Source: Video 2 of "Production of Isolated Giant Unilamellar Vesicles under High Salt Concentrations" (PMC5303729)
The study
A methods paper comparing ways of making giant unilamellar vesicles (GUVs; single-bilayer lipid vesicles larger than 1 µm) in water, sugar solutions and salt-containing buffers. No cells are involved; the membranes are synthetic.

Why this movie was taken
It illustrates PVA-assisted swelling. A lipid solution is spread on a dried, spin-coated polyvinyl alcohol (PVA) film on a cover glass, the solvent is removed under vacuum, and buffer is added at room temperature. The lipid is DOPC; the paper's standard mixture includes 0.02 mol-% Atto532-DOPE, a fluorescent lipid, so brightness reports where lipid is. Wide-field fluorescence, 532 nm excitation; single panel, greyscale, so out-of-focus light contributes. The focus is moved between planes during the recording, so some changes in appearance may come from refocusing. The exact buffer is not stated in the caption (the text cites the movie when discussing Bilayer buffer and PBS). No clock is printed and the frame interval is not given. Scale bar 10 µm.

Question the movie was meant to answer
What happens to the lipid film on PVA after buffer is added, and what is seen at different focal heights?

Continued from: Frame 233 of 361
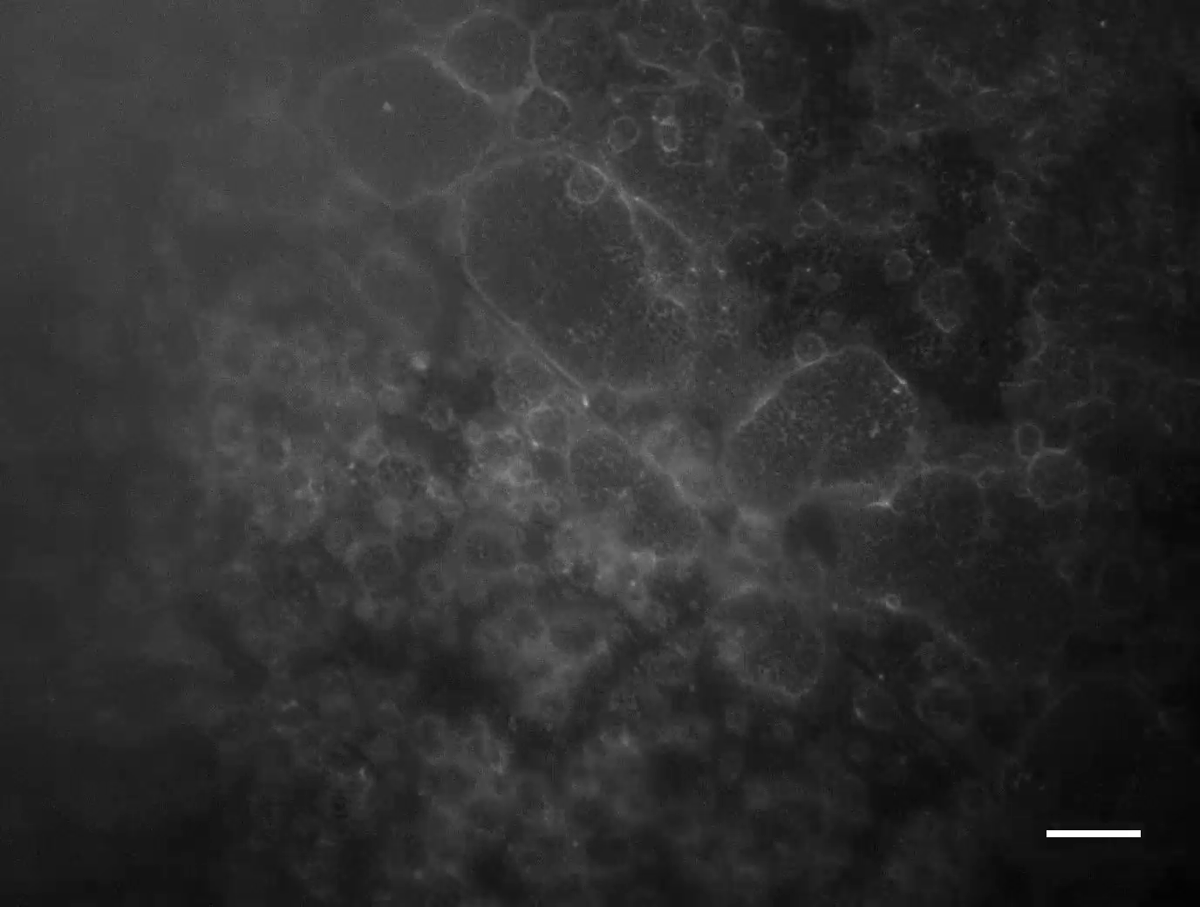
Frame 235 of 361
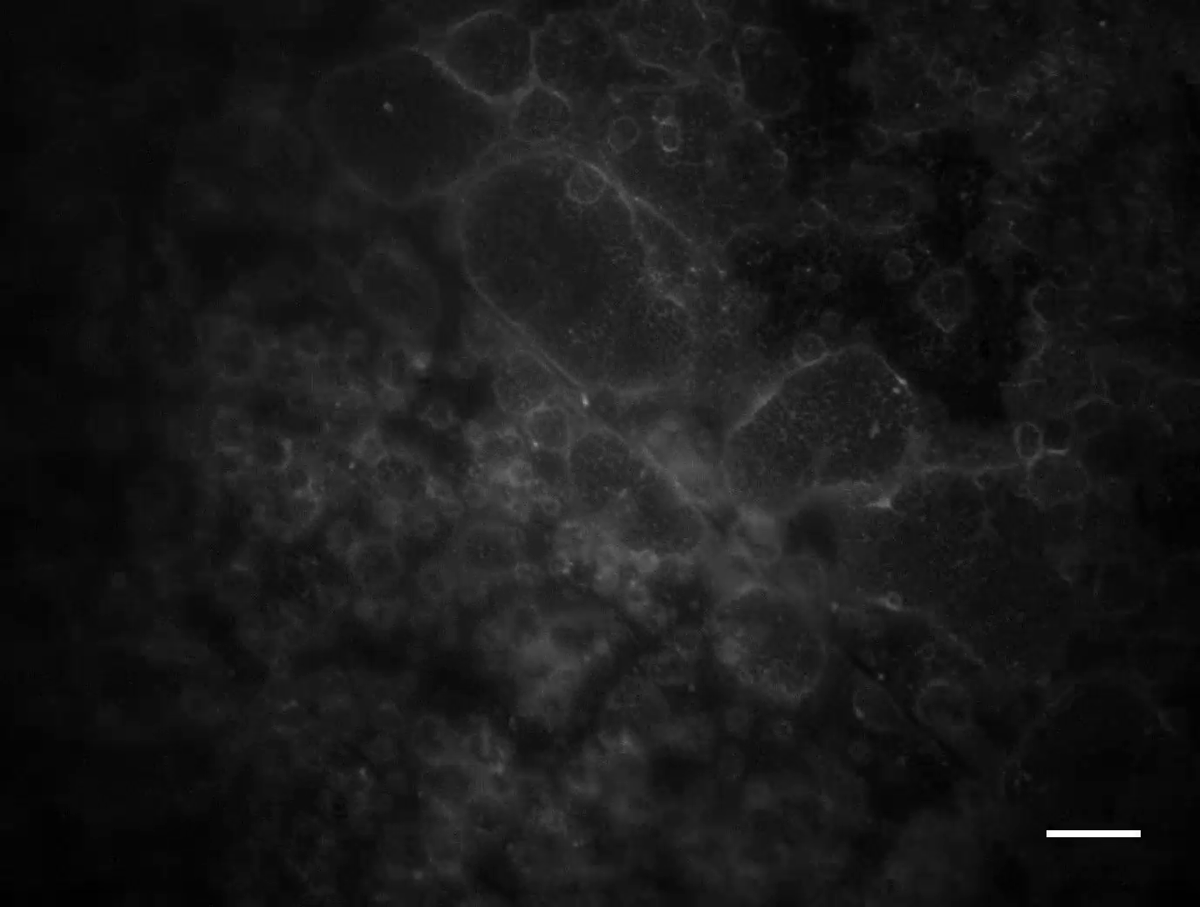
The membrane foam largely keeps its large-scale architecture, while the new front edge finishes forming. The large compartments, including the speckled one formed by fusion, keep their sizes and separating rims, and the 3 µm ring at the margin of the largest one persists, so its contact with the larger membrane remains stable.

At the front, the straight Atto532-DOPE-rich edge, which stopped short of the small ring, reaches it by frame 234 and stays continuous. Membrane is probably being drawn taut between the speckled compartment and the ring, or the last stretch rose into focus. The branched remnant inside the wide space and the roughly 6 µm outline beneath the ring both persist, so the outline is a stable membrane rather than a passing one; its weaker rim follows the general dimming.

The haze falls over two frame steps, most over the older side's margin, while rims remain. This again favours changing stray light over lipid loss. The older side's oval outline, about 8 µm wide, is mainly unmasked rather than newly swollen.

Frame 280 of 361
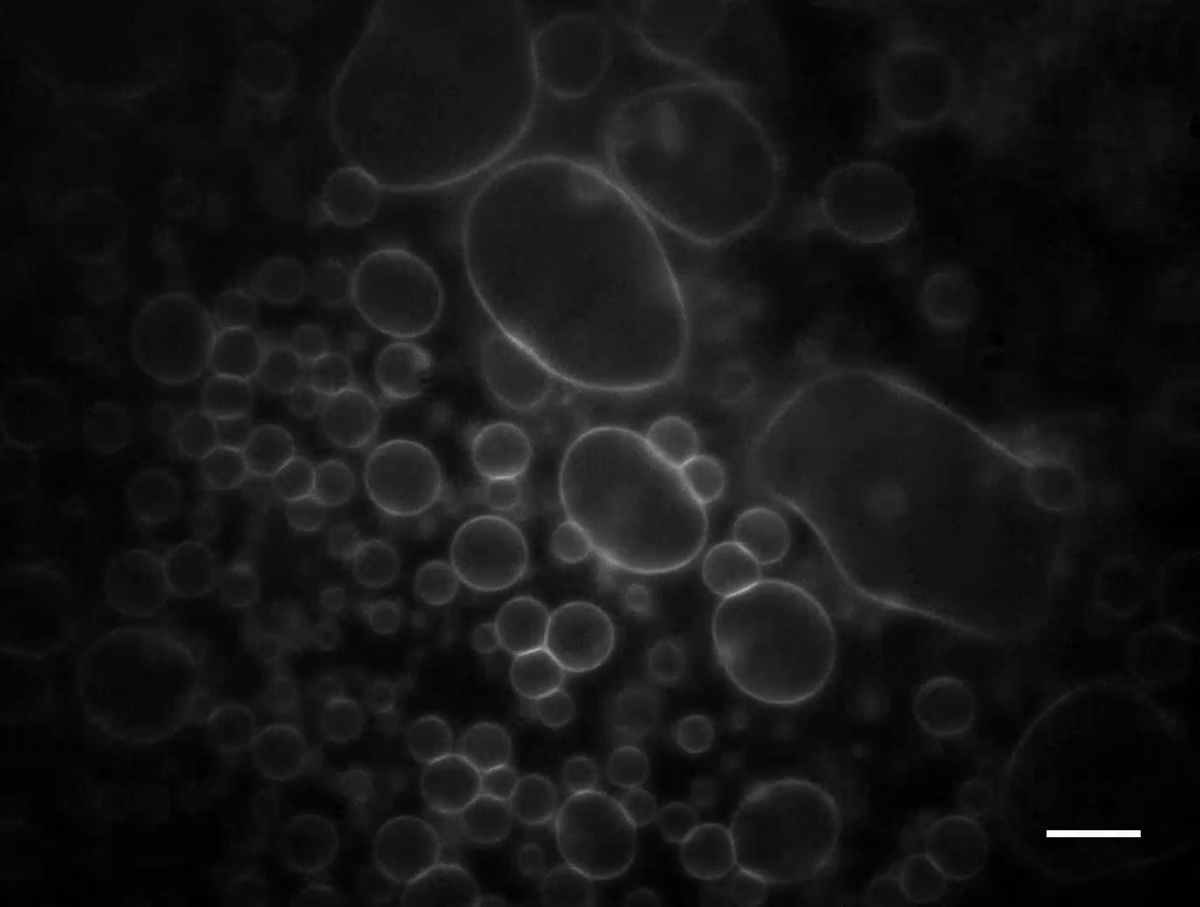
The membrane foam undergoes one more large fusion, then proves to be the base of a layer of rounded giant vesicles. Between frames 247 and 248 the wall between the speckled compartment and the wide space below fails, and the bright Atto532-DOPE-rich wedge collapses to a compact clump, probably surplus wall membrane. By 250 the notch on the front side has snapped into a taut edge running to the small front ring. The rest then stays nearly still.

Between frames 274 and 276 the focus moves, evidently upward: film specks blur while smooth rims sharpen everywhere at once, too widely and quickly for sudden growth. The fused compartment has one continuous rim over 30 µm long, with the clump blurred beneath it, which confirms the merger. The hazy older side contains crowded vesicles, mostly 3–8 µm, rounded by membrane tension and flattened where they touch.

A smooth single vesicle about 18 µm long stands where the pair above the largest compartment lost its shared wall, which supports fusion there rather than rupture. Closure looks likely; unilamellarity and release from the film remain unproven.

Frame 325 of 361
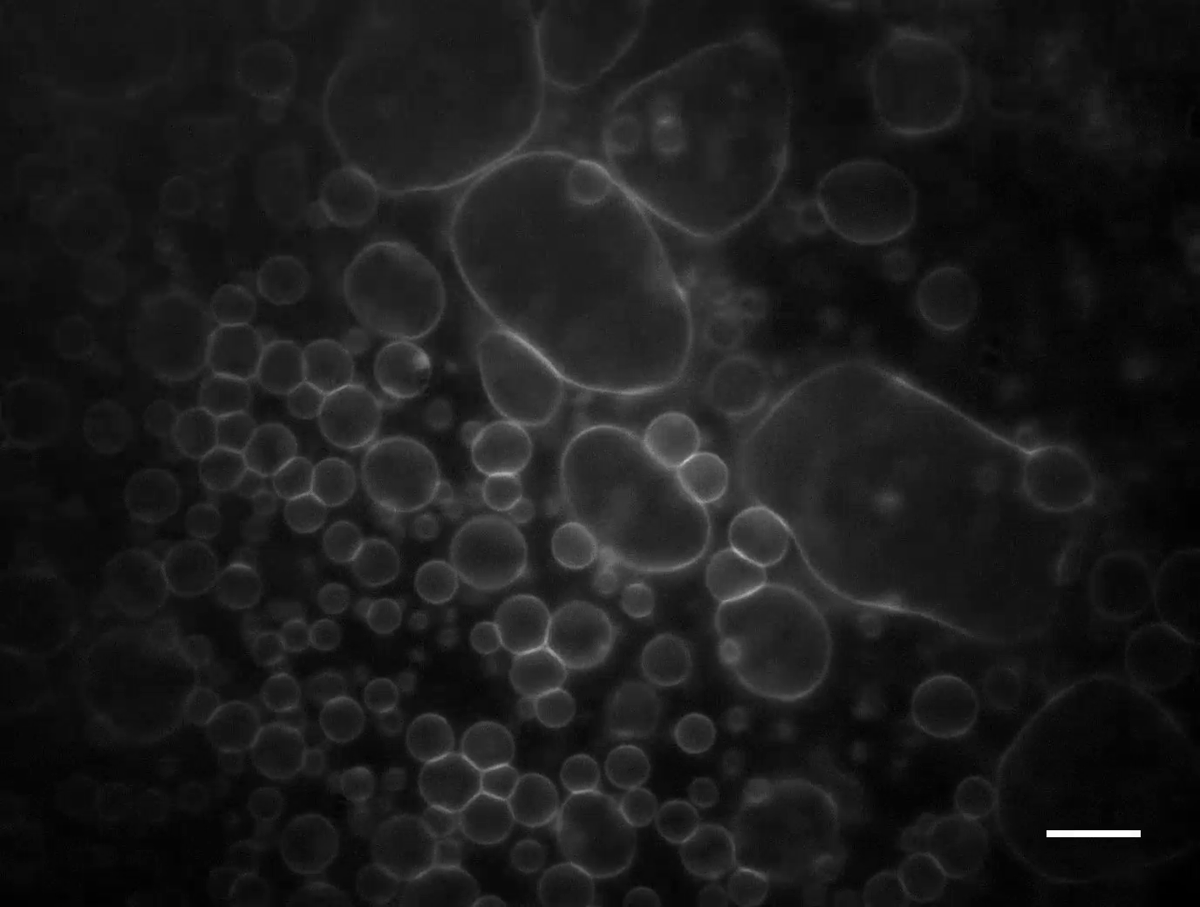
The giant vesicles hold a nearly stable arrangement while the focus sweeps down to the film, past it, and back to a plane somewhat lower than in frame 280. Almost all vesicles return with the same neighbours and shared contacts, so the disappearance of rims during the sweep is optical. Two local changes follow the sweep, with rims around them still sharp. A ring about 3 µm wide at the front corner of the fused compartment shrinks to a stub by frame 321. Then, by 325, the round vesicle about 8 µm wide wedged between the two upper large ones gives way to a larger outline reaching the edge of view, probably by fusing with a neighbour.

At film level, small vesicles dissolve into haze while Atto532-DOPE specks sharpen, so residual lipid lies beneath them. This supports the earlier idea that vesicles above the film blurred the older side. The largest compartments keep broad outlines even there, suggesting wide, probably attached bases rather than free spheres.

Lower sections are also less round: the central vesicle, about 15 µm long, is indented by two small neighbours, and the one beside the largest oval looks angular. Crowding and adhesion probably shape these flexible membranes near their bases. Rings about 3–5 µm wide within larger outlines may be enclosed vesicles or vesicles lying underneath; wide-field imaging cannot decide.

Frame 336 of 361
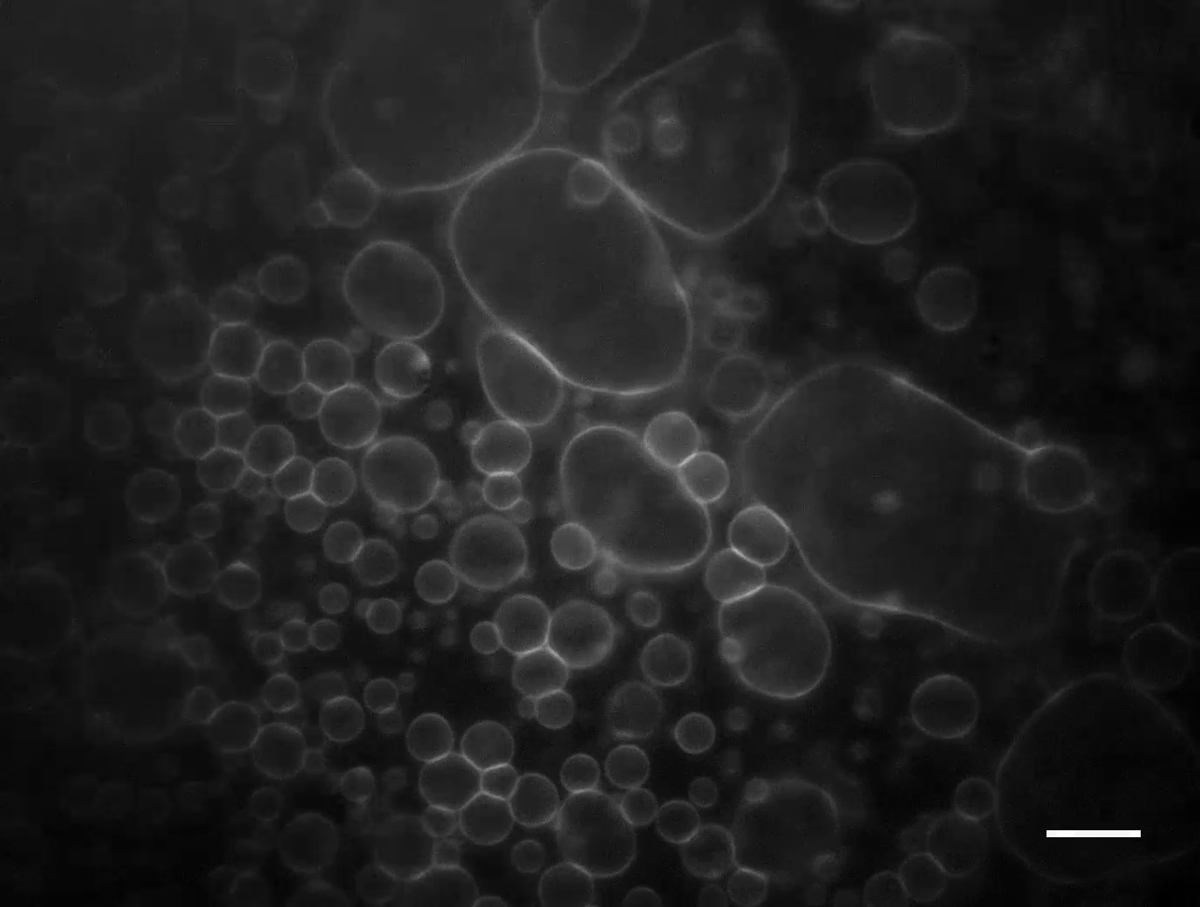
The giant vesicles are nearly stationary: neighbours keep their sizes and contacts, and no clear fusion, rupture or new growth of a large vesicle appears. The packed cluster on the older side keeps its straight shared walls, and the central vesicle, about 15 µm long, stays indented by the same two small neighbours. Close contact alone is therefore not enough to make these DOPC membranes fuse. Bilayers in contact generally face a hydration barrier, and fusion here probably needs locally high tension or a defect at the contact.

One vesicle about 3 µm wide below the central one shifts by roughly 1 µm while its neighbours stay put, so it is probably only loosely tethered. The others are likely held by crowding or by remaining links to the film. Some small rims sharpen or fade slightly, as a minor focus change could produce. The haze over the older side's margin rises and falls without moving the membranes, again favouring stray or changing light over lipid gain.

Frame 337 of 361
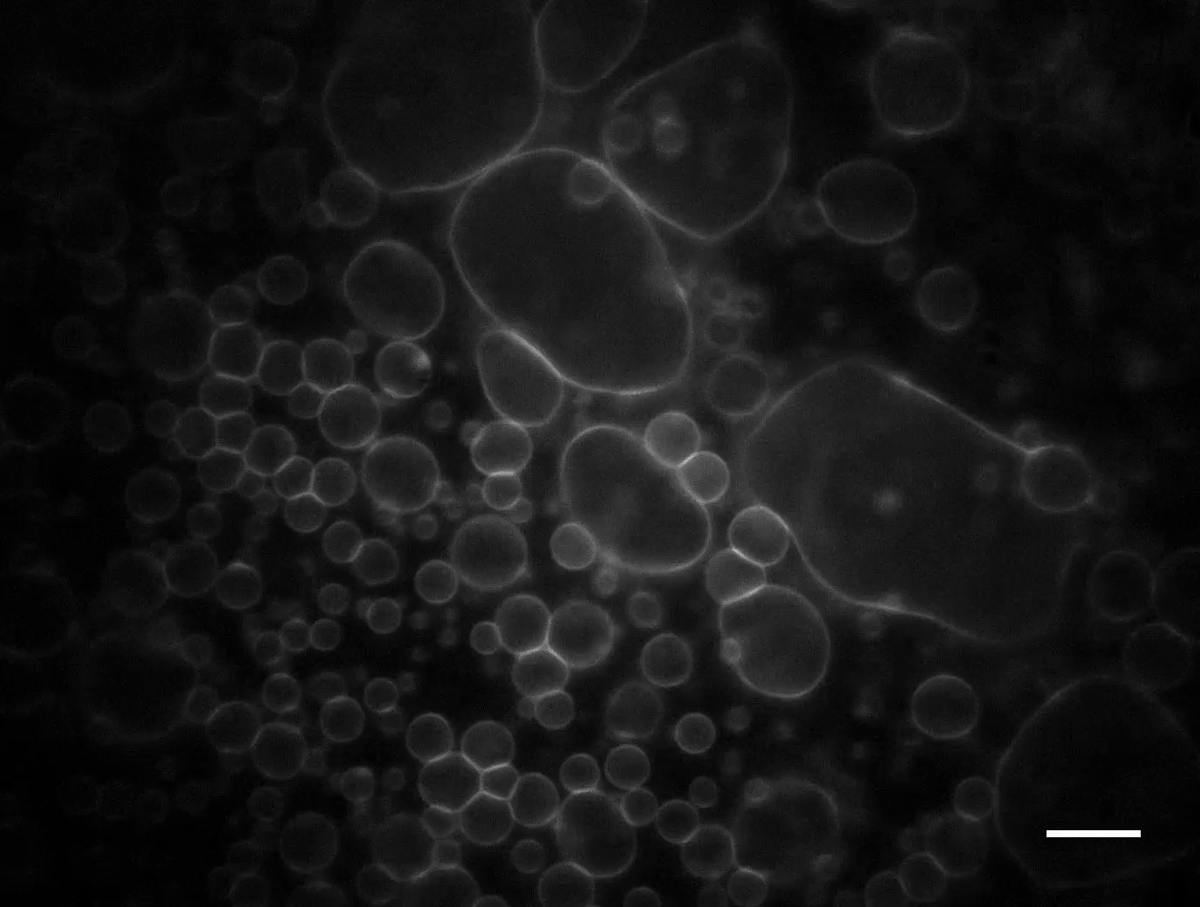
The giant vesicles do not visibly change over this single frame step: sizes, shared walls and neighbours all match, including the indented central vesicle and the packed cluster on the older side. The arrangement therefore remains stationary, with no new swelling, fusion or rupture.

Only the haze drops, most strongly over the older side's outer margin, while the membrane rims stay put. This again fits stray or changed light rather than Atto532-DOPE leaving. Faint outlines there, about 5–12 µm wide, become easier to see, but several were already dimly present, so they are unmasked vesicles rather than new ones.

Against the darker background, many vesicle interiors remain slightly brighter than the gaps between them. That glow probably comes from membrane above and below the focal plane, as expected if these are closed shells rather than open walls. It supports closure, but wide-field light cannot prove it or count the bilayers.

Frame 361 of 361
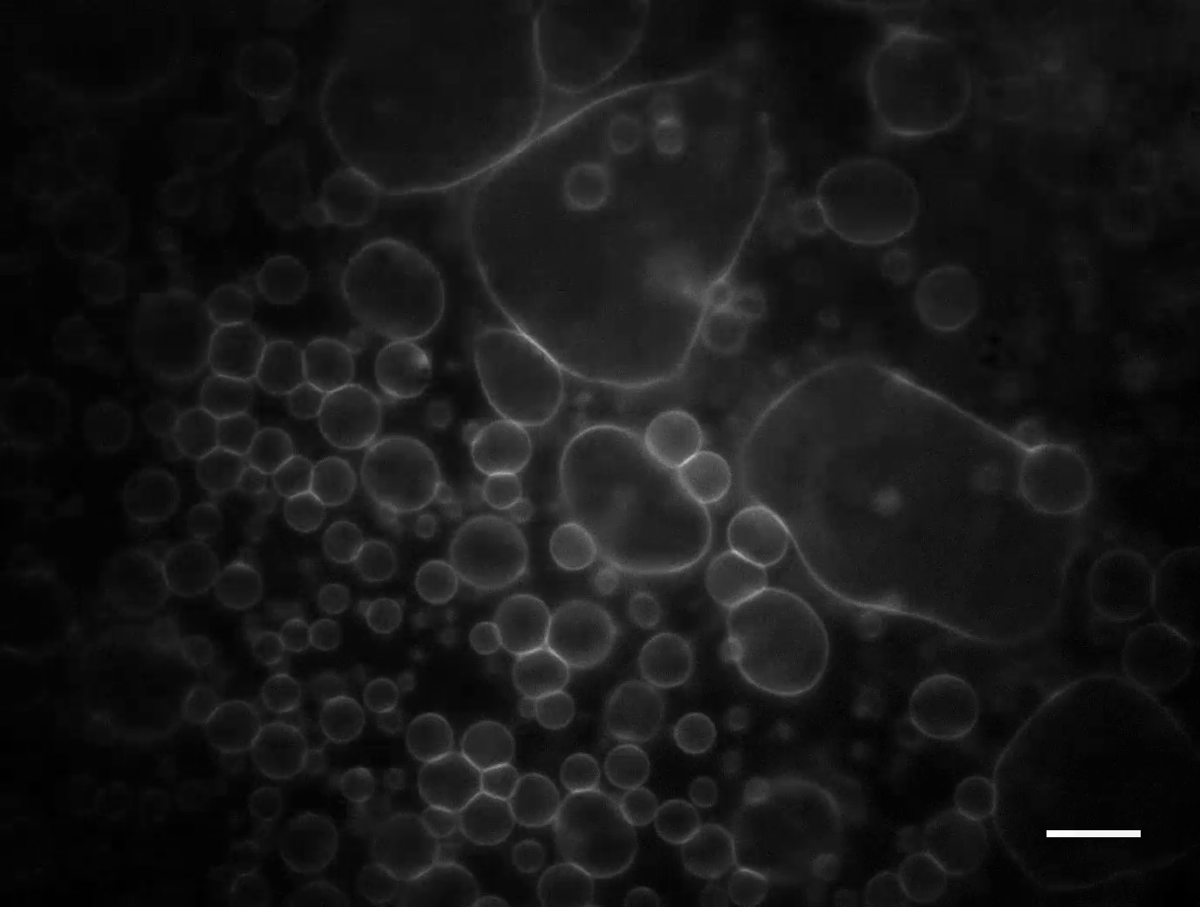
The giant vesicles can still fuse. The largest oval and its neighbour toward the flat film, roughly 28 and 20 µm long, stay separate through frame 344 and lose their shared wall by 345, within one frame step, leaving one compartment over 30 µm across. Nearby rims stay sharp and the outer outline reshapes, so this is not refocusing. Such a contact, stable for so long before it fails, suggests a rare local trigger rather than steady thinning.

The notches where the two met open into smoother edges over the next one or two frames, one now nearly straight, as expected when line-of-contact constraints vanish and the combined membrane redistributes. A diffuse Atto532-DOPE-rich clump appears at one former junction, probably surplus wall membrane. The small ring once at that wall barely moves and now lies clear of any rim, so it is probably enclosed or anchored beneath.

A roughly 6 µm vesicle beside the merged one disappears between frames 347 and 348, through bursting, fusion or displacement. The rest then holds still, including the crowded small vesicles: remodelling here is rare and abrupt, separated by long stable periods.

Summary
DOPC forms fluid bilayers, and water entering between them and the swelling PVA can lift, inflate and fuse them into vesicles. With no clock, times here are frame numbers. The film starts flat and patchy (frame 1), softens by frame 4, then buds, and holes nucleate and spread from about frame 28. Straight dark lines, probably cracks or wrinkles in the PVA that follow existing streaks, lengthen by frame 47, and membrane beside them detaches. Small rings coarsen into crowded compartments by frame 67. A detachment front crosses the flat film beyond the first line, leaving 2–4 µm rings that become larger compartments by frame 163. Walls then vanish one at a time, usually within a single frame step, most clearly at frames 178–179, 192–193, 227–228 and 247–248, so fusion is the likely main route to the largest sizes, alongside swelling. Refocusing at frames 274–276 reveals rounded giant vesicles. They stay largely still afterwards, apart from a probable fusion at 322–325, a large fusion at 344–345 and the loss of a neighbour by 348.

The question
The movie answers this partly. After hydration, the lipid film breaks up, detaches and becomes giant vesicles through swelling and probable fusion (frames 28–67, 118–250). At film level, Atto532-DOPE shows residual specks, ragged edges and the bases of large compartments, while smaller vesicles blur into haze (frames 196, 235 and the sweep between 297 and 313). Higher up, smooth, rounded vesicles from about 3 to over 30 µm appear (frames 280, 361), so the film-level view hides much of the product. In other work, osmotic pressure from dissolving polymer is proposed to offset the adhesion that salt adds between bilayers (PMC10116648); the formation seen here is compatible with that but does not test it. The movie does not prove that vesicles are unilamellar, fully closed or released. It gives no rates, and one unspecified buffer cannot show what salt does.

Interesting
First, the fragmented film gives mostly small vesicles, while the largest arise beyond the first line, where the sheet was more continuous (frames 1, 361). Initial film continuity may limit how much membrane can fuse together. I have low to moderate confidence, because the line and the timing differ too. Patterned lipid patches of set size on uncracked PVA would test it.

Second, detachment sprouts along straight lines (frames 47, 67), although the first holes opened earlier, some well away from them (frames 28–36). PVA cracks may admit water or release tension, but they are not the only trigger. I am fairly confident of the association, less so of the cause. Scratching PVA deliberately, with a dye in the polymer and another in the buffer, could separate these options.

Third, in the late phase crowded small vesicles flatten against each other without visibly fusing, whereas large neighbours lose walls abruptly after long contact (frames 344–345). Tension, contact area or leftover multilayers may decide. The selectivity looks real, but its cause is a guess. Osmotic shifts or micropipette aspiration could vary tension, while confocal imaging and content-mixing dyes would distinguish full fusion from rupture.

